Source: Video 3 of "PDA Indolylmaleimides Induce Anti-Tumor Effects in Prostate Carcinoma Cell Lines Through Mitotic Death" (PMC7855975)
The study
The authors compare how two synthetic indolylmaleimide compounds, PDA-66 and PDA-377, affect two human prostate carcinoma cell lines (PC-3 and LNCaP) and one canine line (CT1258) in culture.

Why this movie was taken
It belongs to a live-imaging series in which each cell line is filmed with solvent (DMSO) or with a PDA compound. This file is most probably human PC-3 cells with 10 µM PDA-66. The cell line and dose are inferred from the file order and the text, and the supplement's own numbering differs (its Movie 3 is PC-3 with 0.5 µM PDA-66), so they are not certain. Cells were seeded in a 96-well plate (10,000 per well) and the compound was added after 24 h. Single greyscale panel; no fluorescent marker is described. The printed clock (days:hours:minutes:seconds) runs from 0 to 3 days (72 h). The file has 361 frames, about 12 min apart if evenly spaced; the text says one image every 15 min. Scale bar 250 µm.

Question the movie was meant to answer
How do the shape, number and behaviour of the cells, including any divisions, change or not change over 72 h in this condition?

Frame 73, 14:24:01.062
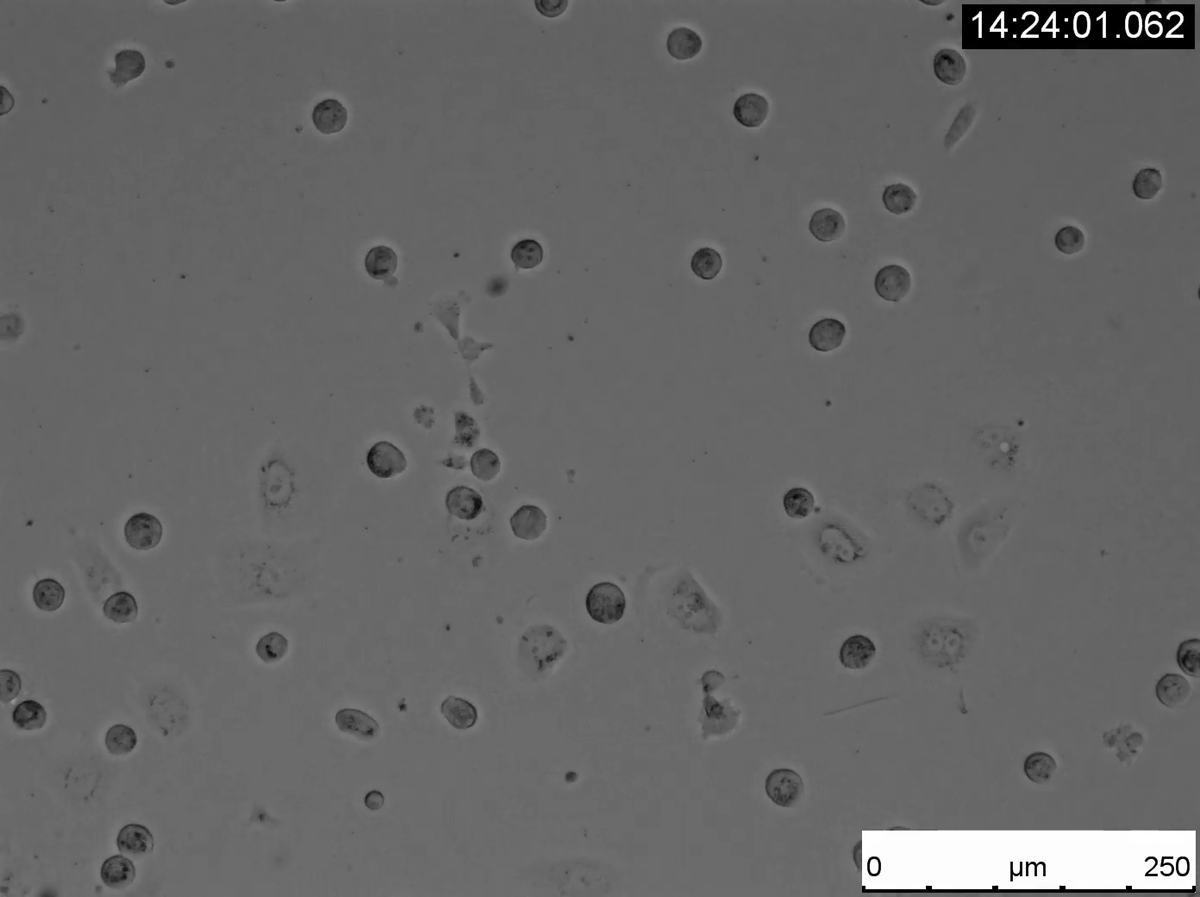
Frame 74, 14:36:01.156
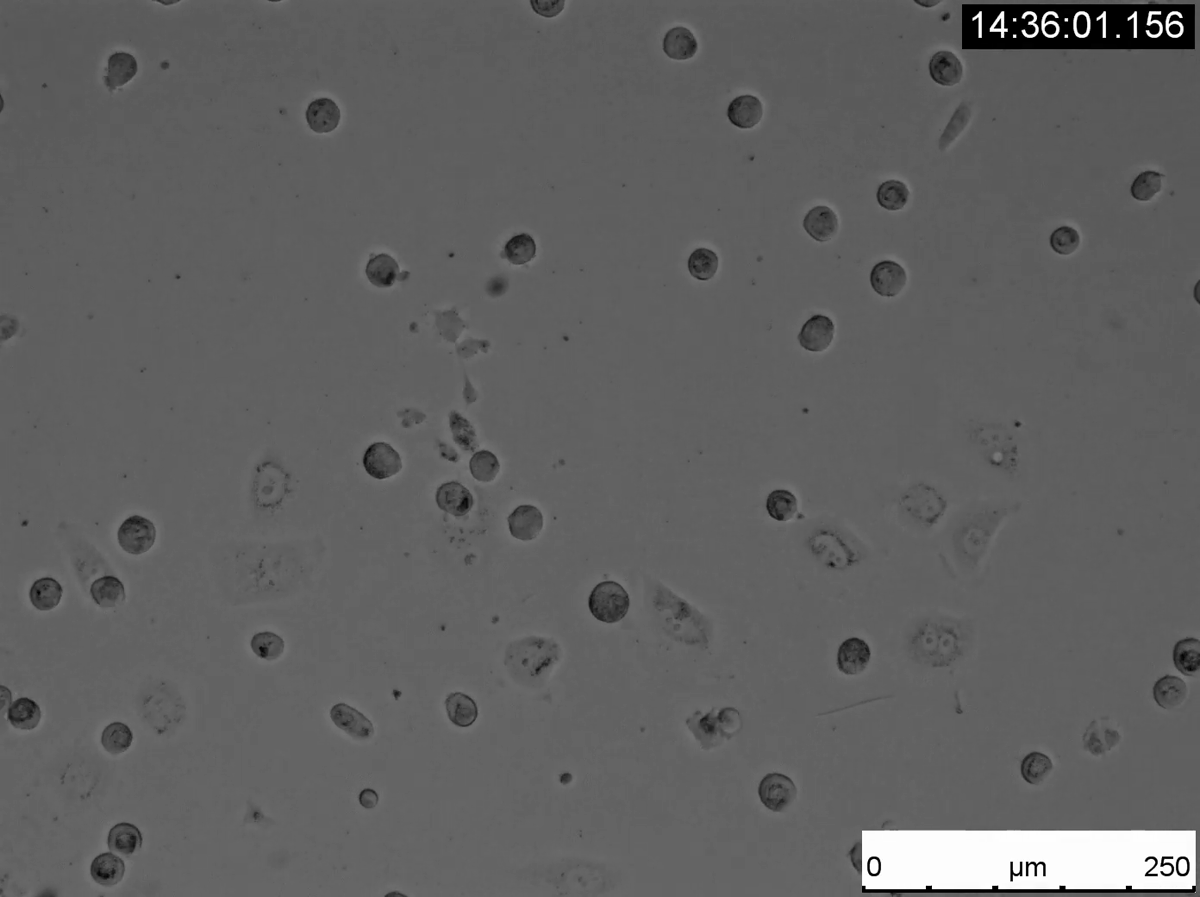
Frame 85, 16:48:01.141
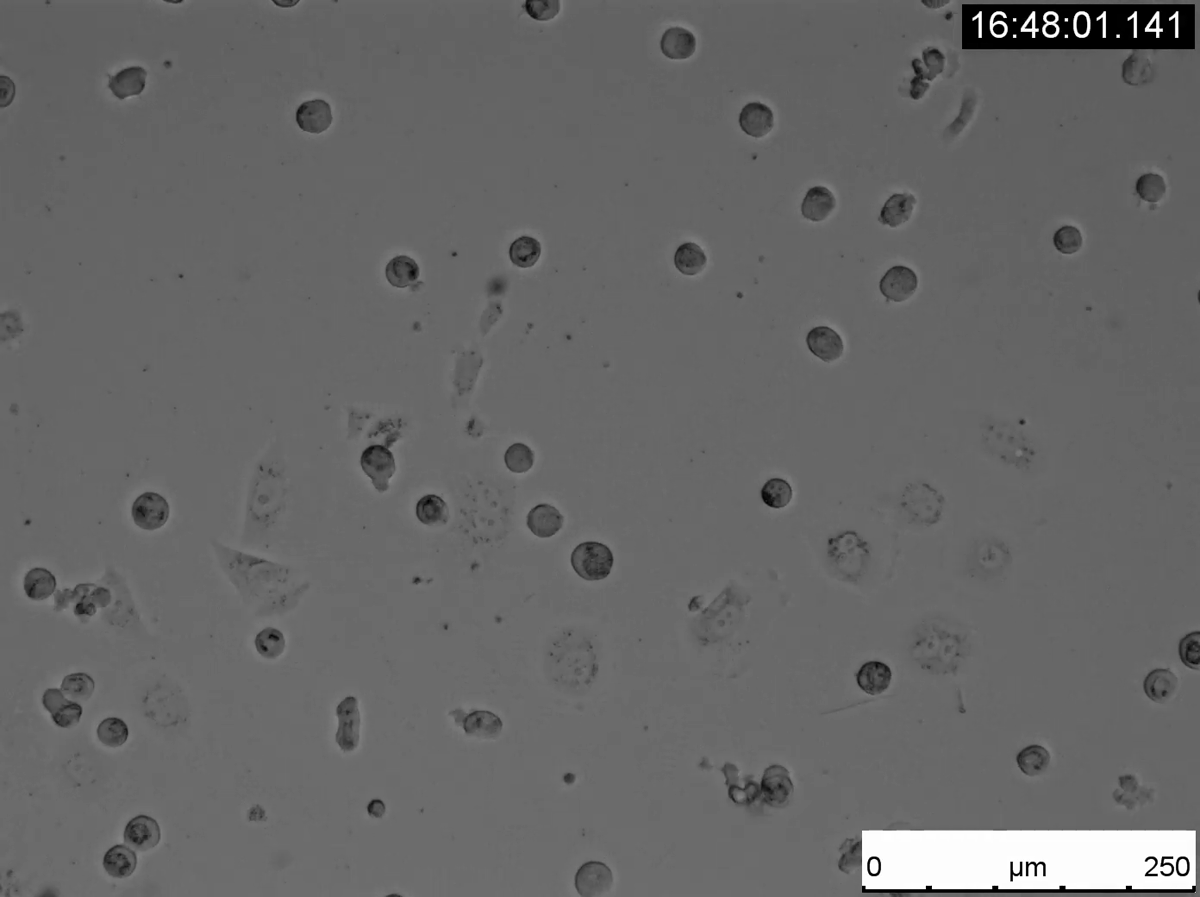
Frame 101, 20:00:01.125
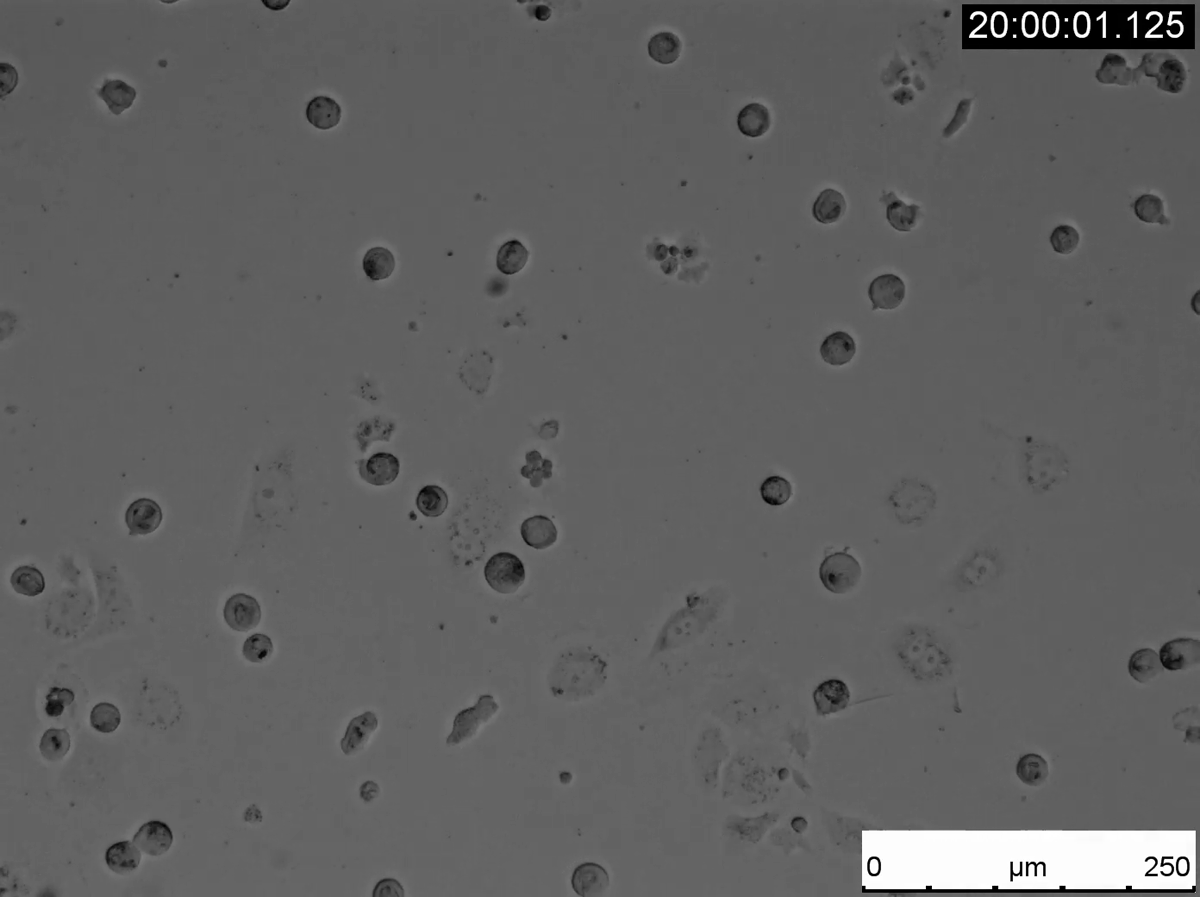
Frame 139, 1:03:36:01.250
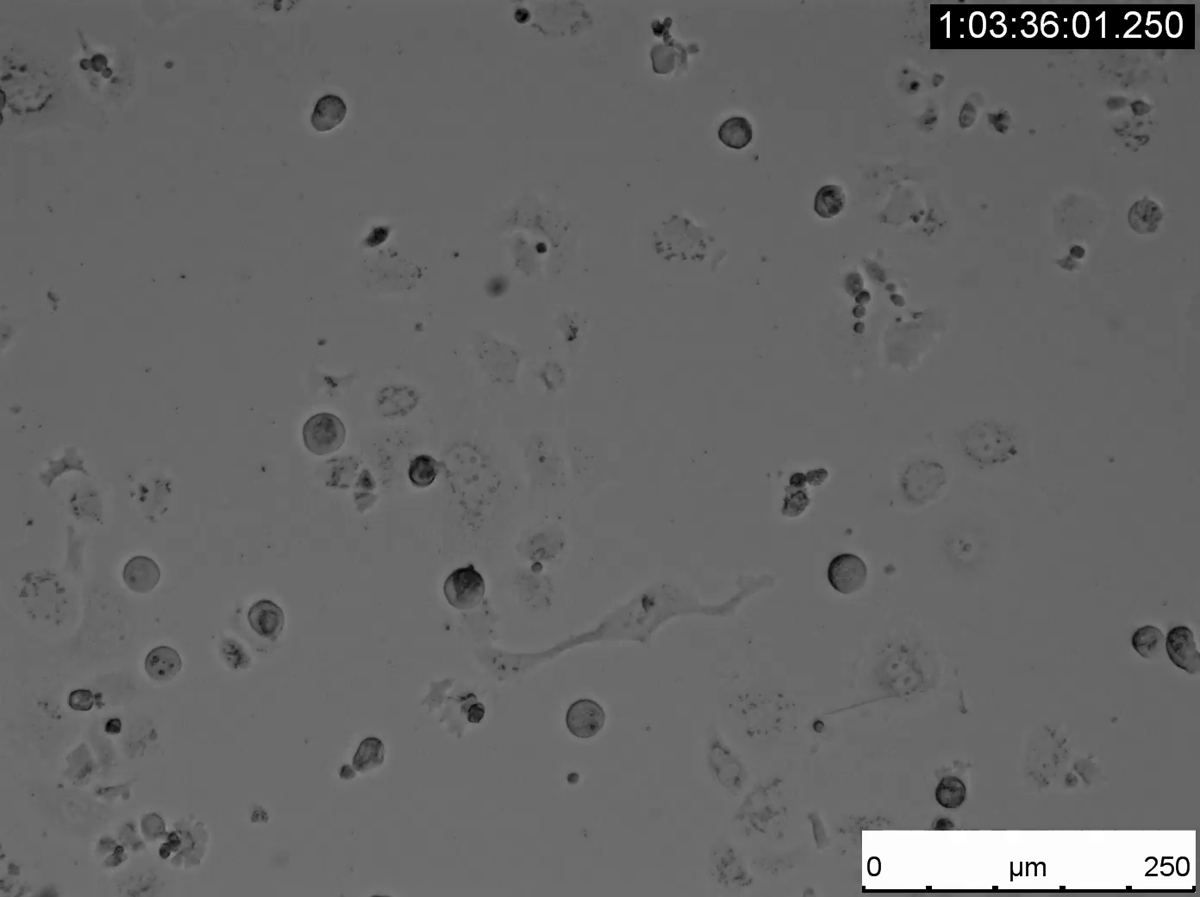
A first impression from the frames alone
Arrested spheres break into many similar-sized lobes, as if the cortex has its own preferred furrow spacing. Seen: a single sphere becomes a bunch of about ten round lobes within 12 min, and others become clovers of four or five. Within each bunch the lobes look similar in size, roughly 11 µm by eye in the first bunch. Ten such lobes hold about the volume of one 25 µm sphere, so the whole cell may be subdivided, unlike small blebs on an intact body. Known: apoptotic cells bleb, and cells leaving mitosis without a spindle can contract in several places. Inference: with no spindle to choose one furrow, cortical contractility or several chromatin masses may set lobe size and number. Some pieces re-spread, which ordinary apoptotic bodies usually do not.

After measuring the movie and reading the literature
Drug-arrested cells burst into lobes, some re-spread
Cancer cells held round for hours in a dish treated with what is probably a microtubule-depolymerizing drug suddenly bubble into several lobes of unequal size that merge, separate or flatten; this may be a division attempt gone wrong or cell death, and it does not show that the cell surface has a preferred furrow spacing.

What cannot be decided comes first. Whether the lobed cells are dying or leaving mitosis needs chromatin, caspase and membrane markers and faster frames, and none is in this greyscale movie.

The event itself is real. A round cell about 25 µm across, intact at frame 61, is a bunch of about ten lobes at frame 62. A second passes from a sphere at 97 to many lobes at 99 and a four-lobed clover at 102. The third cell named by the first reader is a misassignment: the dark cell stays whole, and the clover belongs to its neighbour. By eye, about 20 of 36 long-round tracked cells in this movie end in lobes, and about 20-25 of 44 in Video_2, apparently another dose of the same compound.

The proposed rule is not supported. Lobes in five bunches run from 5 to 16 µm, and volumes differ 2- to 33-fold within a bunch. Three bunches are moderately even (CV 0.12-0.23), two are not (0.42-0.44). Visible lobes hold 0.35-0.48 of the parent volume, though hidden and flattened parts are missed. The tidy clover is a late stage: the same cell had about eight to ten lobes 36 min earlier.

What follows is mixed. About 12 of the 20 lobed cells leave something flattened within three hours. Of four followed closely, three gave separate pieces, one merged into a single flat cell, and one of the pieces had a nucleus-like outline. In the apparent control, one cell was lobed for a single frame and then made two daughters; but five of eight enlarged control exits split directly, and a dark, apparently dying control cell made lobes beside a pale flat area. A flat area is therefore not proof of survival, and lobing is not proof of either fate.

My best reading, inferred at about even odds, is slippage with contractions that no spindle organises in the cells that re-spread, with ordinary death in others. The source paper shows apoptotic bodies and slippage as separate fates, in Fig. 2 and text. The nearest paper opened reports HeLa cells in other indole tubulin inhibitors blebbing intensely, then dividing abnormally into unequal products that readhere. What is left as new is small: more than two pieces can settle separately, and lobe number coarsens with time. Frames every 30-60 s with H2B and a caspase reporter would decide.

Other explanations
1. Apoptosis during or after arrest, with apoptotic bodies: about 40% as the main process, and certainly some events. For: the authors' reading of Fig. 2A-D; many lobes end as dark spheres; dying control cell 51 makes lobes and a pale flat area. Against: separate pieces changing shape and moving apart, lobes merging into one flat cell, one nucleus-like outline 6-7 h later.

2. Intrinsic preferred furrow spacing: about 5%. For: 3 of 5 bunches have diameter CV 0.12-0.23. Against: range 5-16 µm overall, CV up to 0.44 in 2 of 5, and number falling to 4 in the same cell. The earliest minutes cannot be tested at 12 min.

3. Lobe number set by chromatin masses or micronuclei: about 5%. For: dark material is uneven between lobes. Against: it is concentrated in one lobe in the first bunch. Untested without a chromatin marker.

4. Artefact (focus, splice, aggregation of neighbours): under 1%. Adjacent cells stay sharp and unchanged in the same frames, and events are spread over many frames in two movies.

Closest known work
Nearest: PMC5386718 (opened, passages read). HeLa in indole-type tubulin inhibitors; after long prometaphase, 'intensely dynamic blebbing and abnormal mitotic division', two unequal products readhere (Fig. 7C legend), others fuse into a multinucleated cell, or die after intense blebbing. Same: drug class, long arrest, blebbing, unequal products, re-adhesion. Left as new: only the count and the detail that about ten lobes can coarsen to about four and that more than two pieces can settle separately (not described in the passages read).

PMC8501611 (opened, passages read): doxorubicin/paclitaxel-treated cells; in a doxorubicin time-lapse of melanoma cells they round, bleb, form 'apoptotic-like bodies' and leave GFP-positive microcells. Differs: other drugs, smaller pieces (2.5-5 µm), 2 h frames.

PMC7855975 (source, opened in passages): apoptotic bodies and slippage as separate fates.

PMC9520339 (opened in part): death in mitosis versus slippage; no lobing in the passages returned.

Recalled, not tested: 1970s 'mini segregant' cells from perturbed cleavage of arrested HeLa; my search did not find them.

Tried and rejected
Watershed segmentation merged touching lobes, and a circle detector put false small circles on the intact parent at frame 61; both failed their control, so diameters are hand readings. Two scans gave no result and were rerun in lighter form. The 124/126 crops in a check and some event crops in a check missed their target.

Event fractions are one observer's judgements on tracker-selected cells, not rates. The control used shorter tracks (at least 3 detections) and only the first 60 of 145 were viewed, so drug and control rates are not matched. The 8 enlarged control exits and the 4 followed drug cells were chosen, not sampled. Cell line, dose and control identity are inferred.

Measurements against my reading: CV 0.12-0.23 in three of five bunches; 5 of 8 enlarged control exits without multi-lobed frames; a dying-looking control cell with lobes and a flat area; about 8 of 20 lobed cells in this movie without a clear flattened piece within 3 h.

